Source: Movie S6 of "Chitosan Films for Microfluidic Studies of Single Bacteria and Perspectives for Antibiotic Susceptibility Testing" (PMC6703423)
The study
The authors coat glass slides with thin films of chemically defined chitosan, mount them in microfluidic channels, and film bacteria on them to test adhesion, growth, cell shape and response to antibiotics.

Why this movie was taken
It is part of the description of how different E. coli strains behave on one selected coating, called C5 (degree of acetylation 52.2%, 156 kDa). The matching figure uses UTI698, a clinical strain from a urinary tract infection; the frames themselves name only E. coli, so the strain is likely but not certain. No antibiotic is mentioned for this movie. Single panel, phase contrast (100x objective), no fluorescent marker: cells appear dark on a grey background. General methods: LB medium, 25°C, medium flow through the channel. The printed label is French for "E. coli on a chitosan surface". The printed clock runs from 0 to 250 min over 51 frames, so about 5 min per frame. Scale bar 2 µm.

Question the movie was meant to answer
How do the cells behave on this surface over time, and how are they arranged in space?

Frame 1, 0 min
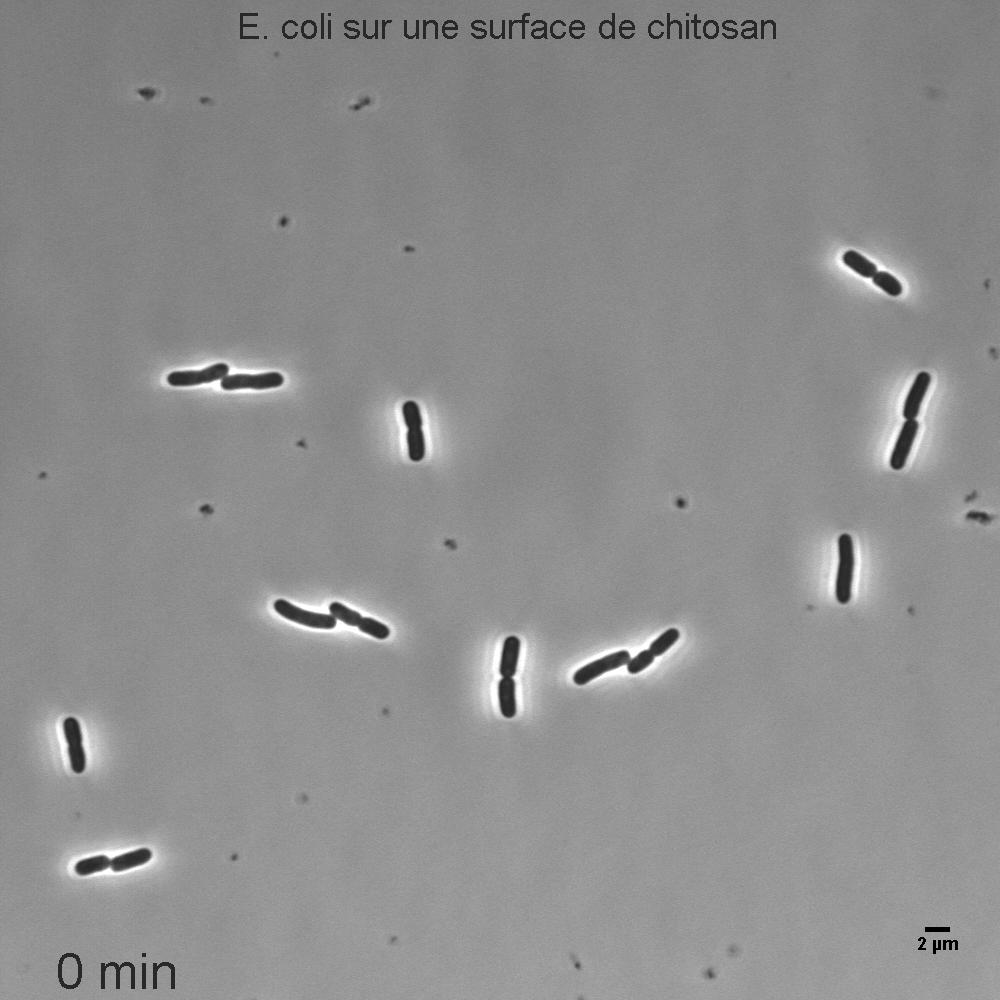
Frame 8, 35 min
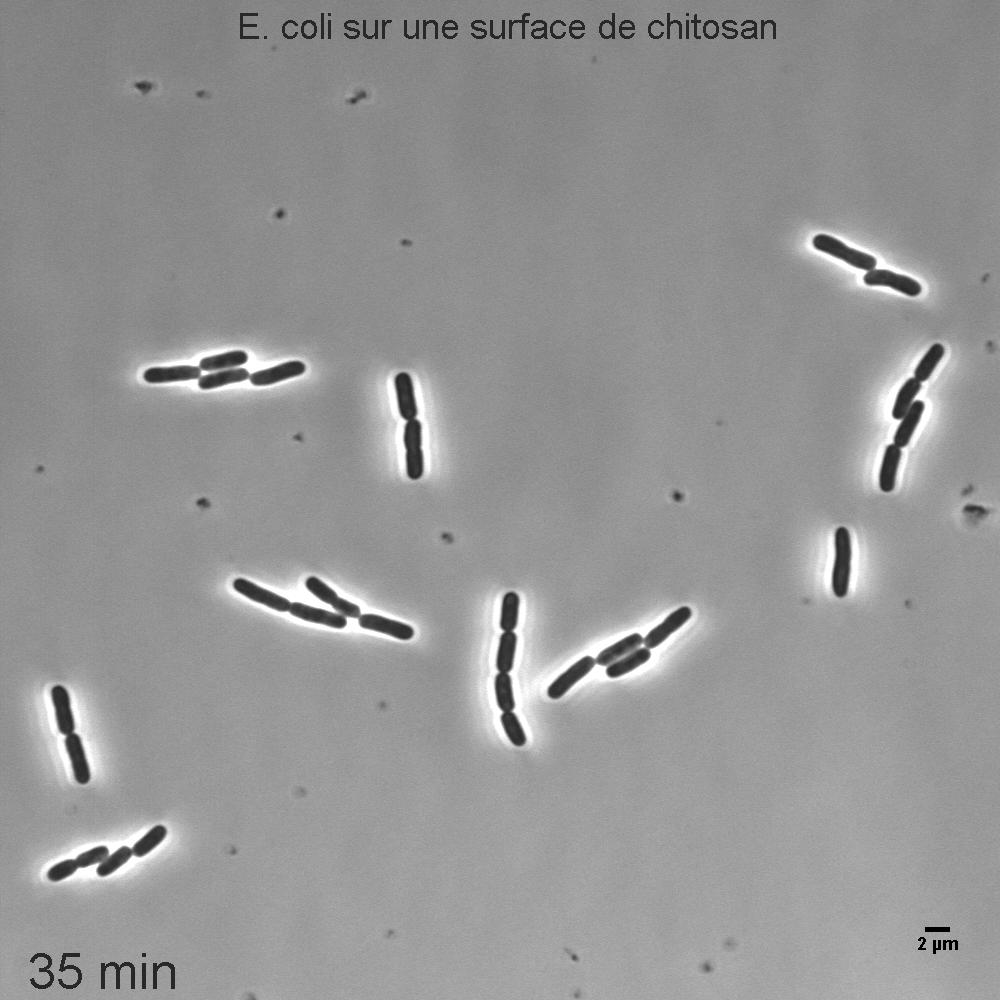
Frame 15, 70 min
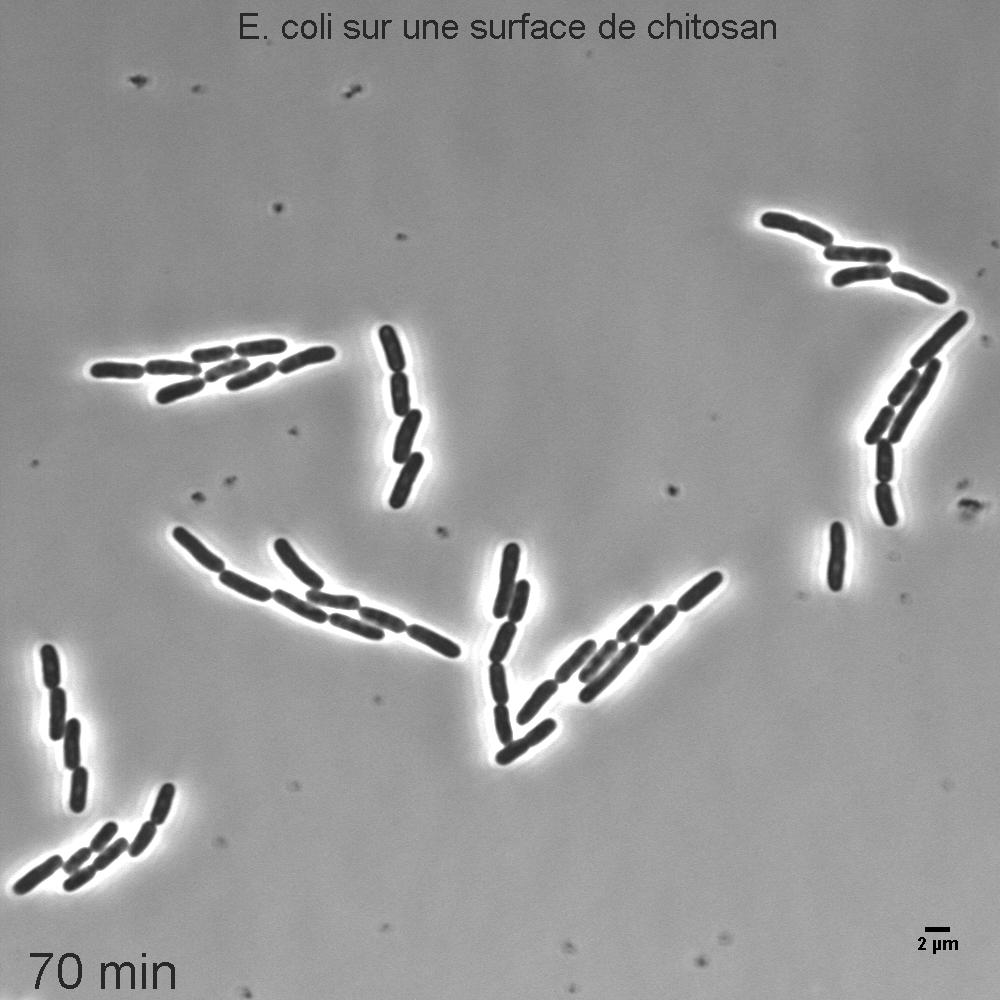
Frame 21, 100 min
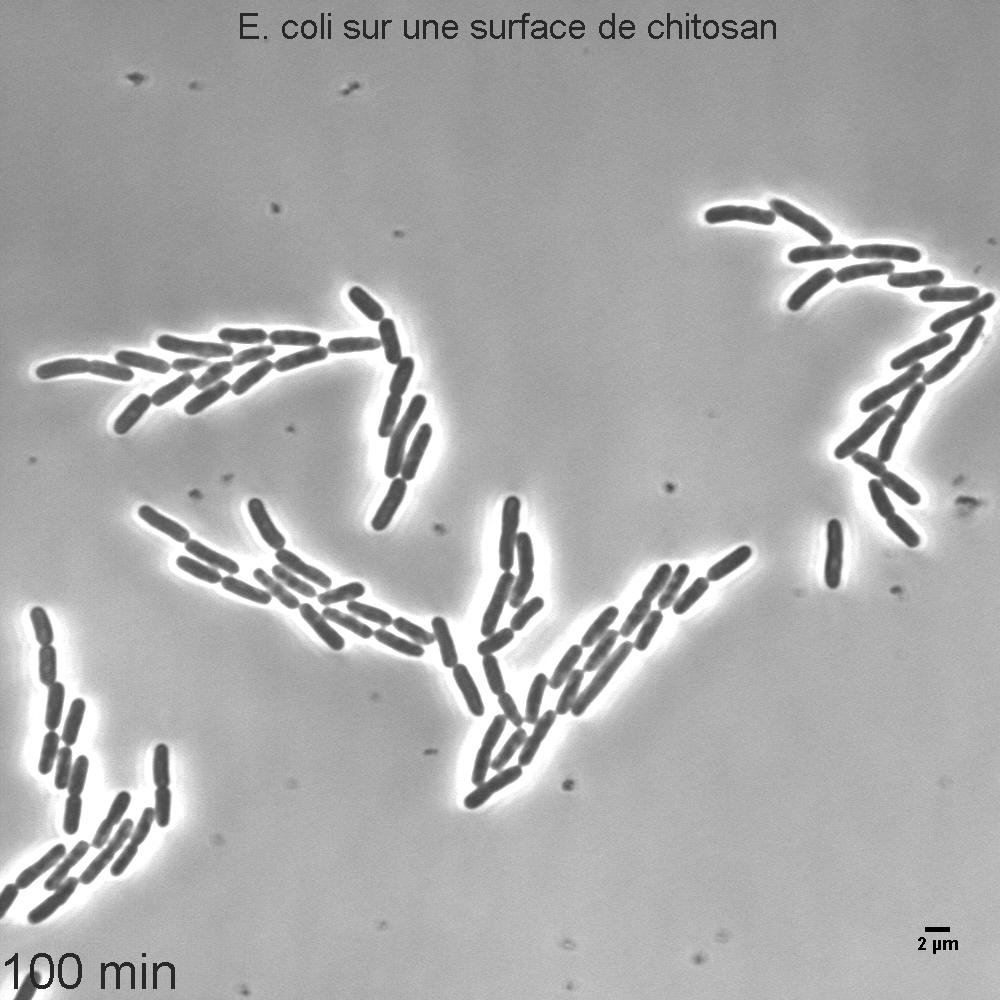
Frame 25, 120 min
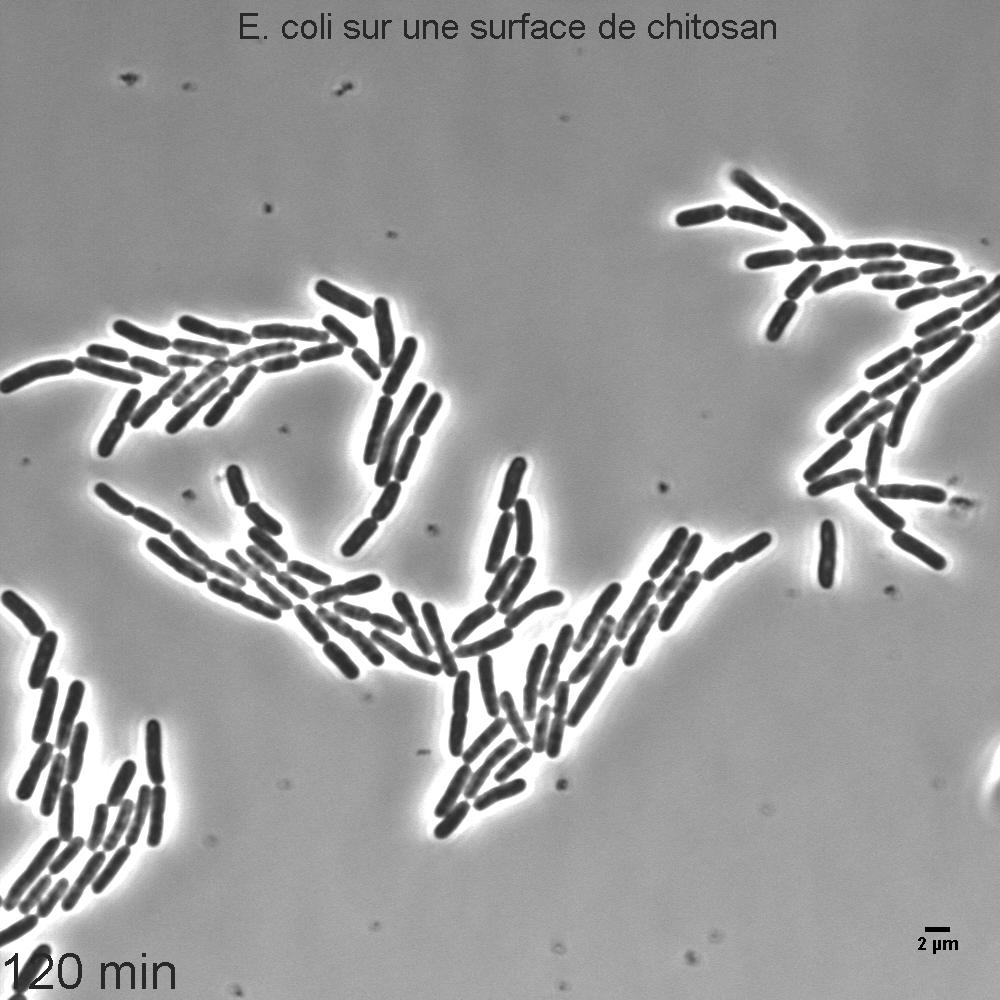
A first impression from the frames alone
End cell levers around its outer pole, which looks anchored. Seen: between 40 and 75 min this rod turns from pointing down to pointing up and right. In the close-ups its free outer pole stays near one place while the pole touching the chain is driven downward by roughly 3 µm (rough reading). Inference: growth pushes the inner pole while the outer pole is held, which creates a torque. Uniform friction along the rod would put the pivot nearer mid-cell. Known: adhesion in E. coli can be polarised, stronger at old poles, and can shape early microcolonies. The notes treat the grip as uniform friction and do not test this.

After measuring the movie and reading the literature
End cell turns about its middle, not tip
A bacterium at the end of a growing chain really does swing round by about 100 degrees, but both its tips move and it turns about a point nearer its middle than its outer tip, so the movie does not show that the tip is anchored.

First, what was not tested: no forces were measured, and pole age was traced only for the cell in question. There the outer pole is the older one: it exists from frame 1, while the inner pole forms at the division seen at frames 5-7. So this is a fair case for the idea that an old pole grips harder.

If a tip is held, the rod should swing about it like a door on its hinge. The swing is real: 99 degrees over frames 9-16. The hinge is not. After stage drift is removed with 12 specks on the glass, the outer pole travels 3.65 µm, the inner 4.62 and the middle 1.88. The middle moves least in 4 of 4 windows. Against my reading, the outer pole moves less than the inner in 2 of the 4, mainly after frame 13.

The point without sideways motion, from -1 at the inner pole to +1 at the outer, lies within 0.25 of the outer pole in 0 of 9 steps. Pooled, it is +0.07 for frames 7-13, +0.42 for 13-16 and +0.26 overall. The highest step, +0.70, comes as the rod pinches in two. Synthetic rods held at the tip read 1.05-1.16, alone or touching a neighbour, so an anchor would have shown.

Even grip with a simple push at one end predicts +0.33 to +0.41. Only frames 13-16 match; the earlier and overall values are lower. A torque at the junction would explain this, but that is inference and could also hide a modest extra grip at the old pole. A firm anchor is excluded for this cell; a mild one is not.

Among other end cells in this movie, 3 of 28 tracks at one segmentation threshold and 0 of 23 at another pivot near the outer pole. This covers one E. coli movie only; Movie S1 gave too few pairs.

The paper reports axial adhesion on C5, pole-only contacts where cells rise, and cites polar adhesion as shaping microcolonies. Pole-only attachment with torsion appears on another coating, C8. Fig. S4, which matches this movie, has no tracking. Old-pole adhesion and folding of daughters were published before.

One side lead: K. pneumoniae end cells on C5 pivot further out, median 0.63-0.64 over 33-34 tracks in 8 colonies. Cell shape and junctions differ too, and it is one movie per species.

Verdict: turning confirmed, anchoring not supported, folding ordinary.

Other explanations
(1) Firm outer-pole anchor: predicts s0 near +1 and a still pole. Against: 0 of 9 steps, outer path 3.65 µm over 9-16. About 0.03.
(2) Modestly stronger grip at the old outer pole (2-3x over the outer 20%): predicts 0.46-0.53 viscous, 0.62-0.69 dry, for a pure end push. Pooled values lie below this, but junction torque could mask it. For: outer pole moves less after frame 13, and the outer pole is the older one. About 0.2.
(3) Late checking of the outer half by the neighbouring chain, or by the rod's own pinching: s0 reaches 0.70 in 1 of 9 steps (14→15), then 0.27. Gap from outer-pole marker to the next cell is still about 15-18 px there, so pole contact is not shown; pinching is visible. Not separable.
(4) Stage drift: about (-6,-6.5) px over 9-16, real but smaller than the outer pole's shift, which is about 38 px even before correction (calculated). Does not create the turn.

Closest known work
Nearest: PMC5856753 (opened by passages). Same: E. coli daughters with stronger old-pole adhesion elongate towards each other, buckle and reposition; the authors also state that most poles slide. Differs: other surface and strain, axial centre-of-mass measure plus laser ablation, not a rotation centre. What is left as new here: only a pivot measurement on one cell and one movie, which does not show anchoring.
PMC2818839 (opened by passages): early daughter arrangement depends on interaction with the substrate; no pivot measure.
PMC4208374, PMC6180060 (search results only, not opened): mechanics and order in E. coli microcolonies.
One search for K. pneumoniae polar adhesion gave nothing comparable; that is a thin search.

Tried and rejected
Phase correlation for drift was unreliable; overlay text picked up as specks; speck positions misplaced by the montage header; all replaced by a check. A check returned nothing. A check is wrong at frames 14-15 (pinching rod split), rejoined in a check. First S5 survey used cell positions for drift, redone with specks. Frame-pair counts in checks treat repeats of one cell as independent and include this cell; replaced by per-track and per-colony counts. First abutting-rod test failed, with missing values and very large scatter because survey filters were left out (end of); repeated with filters.
Not run: lineage pole age for the other end cells; any force measurement; pivot tracking in S2.

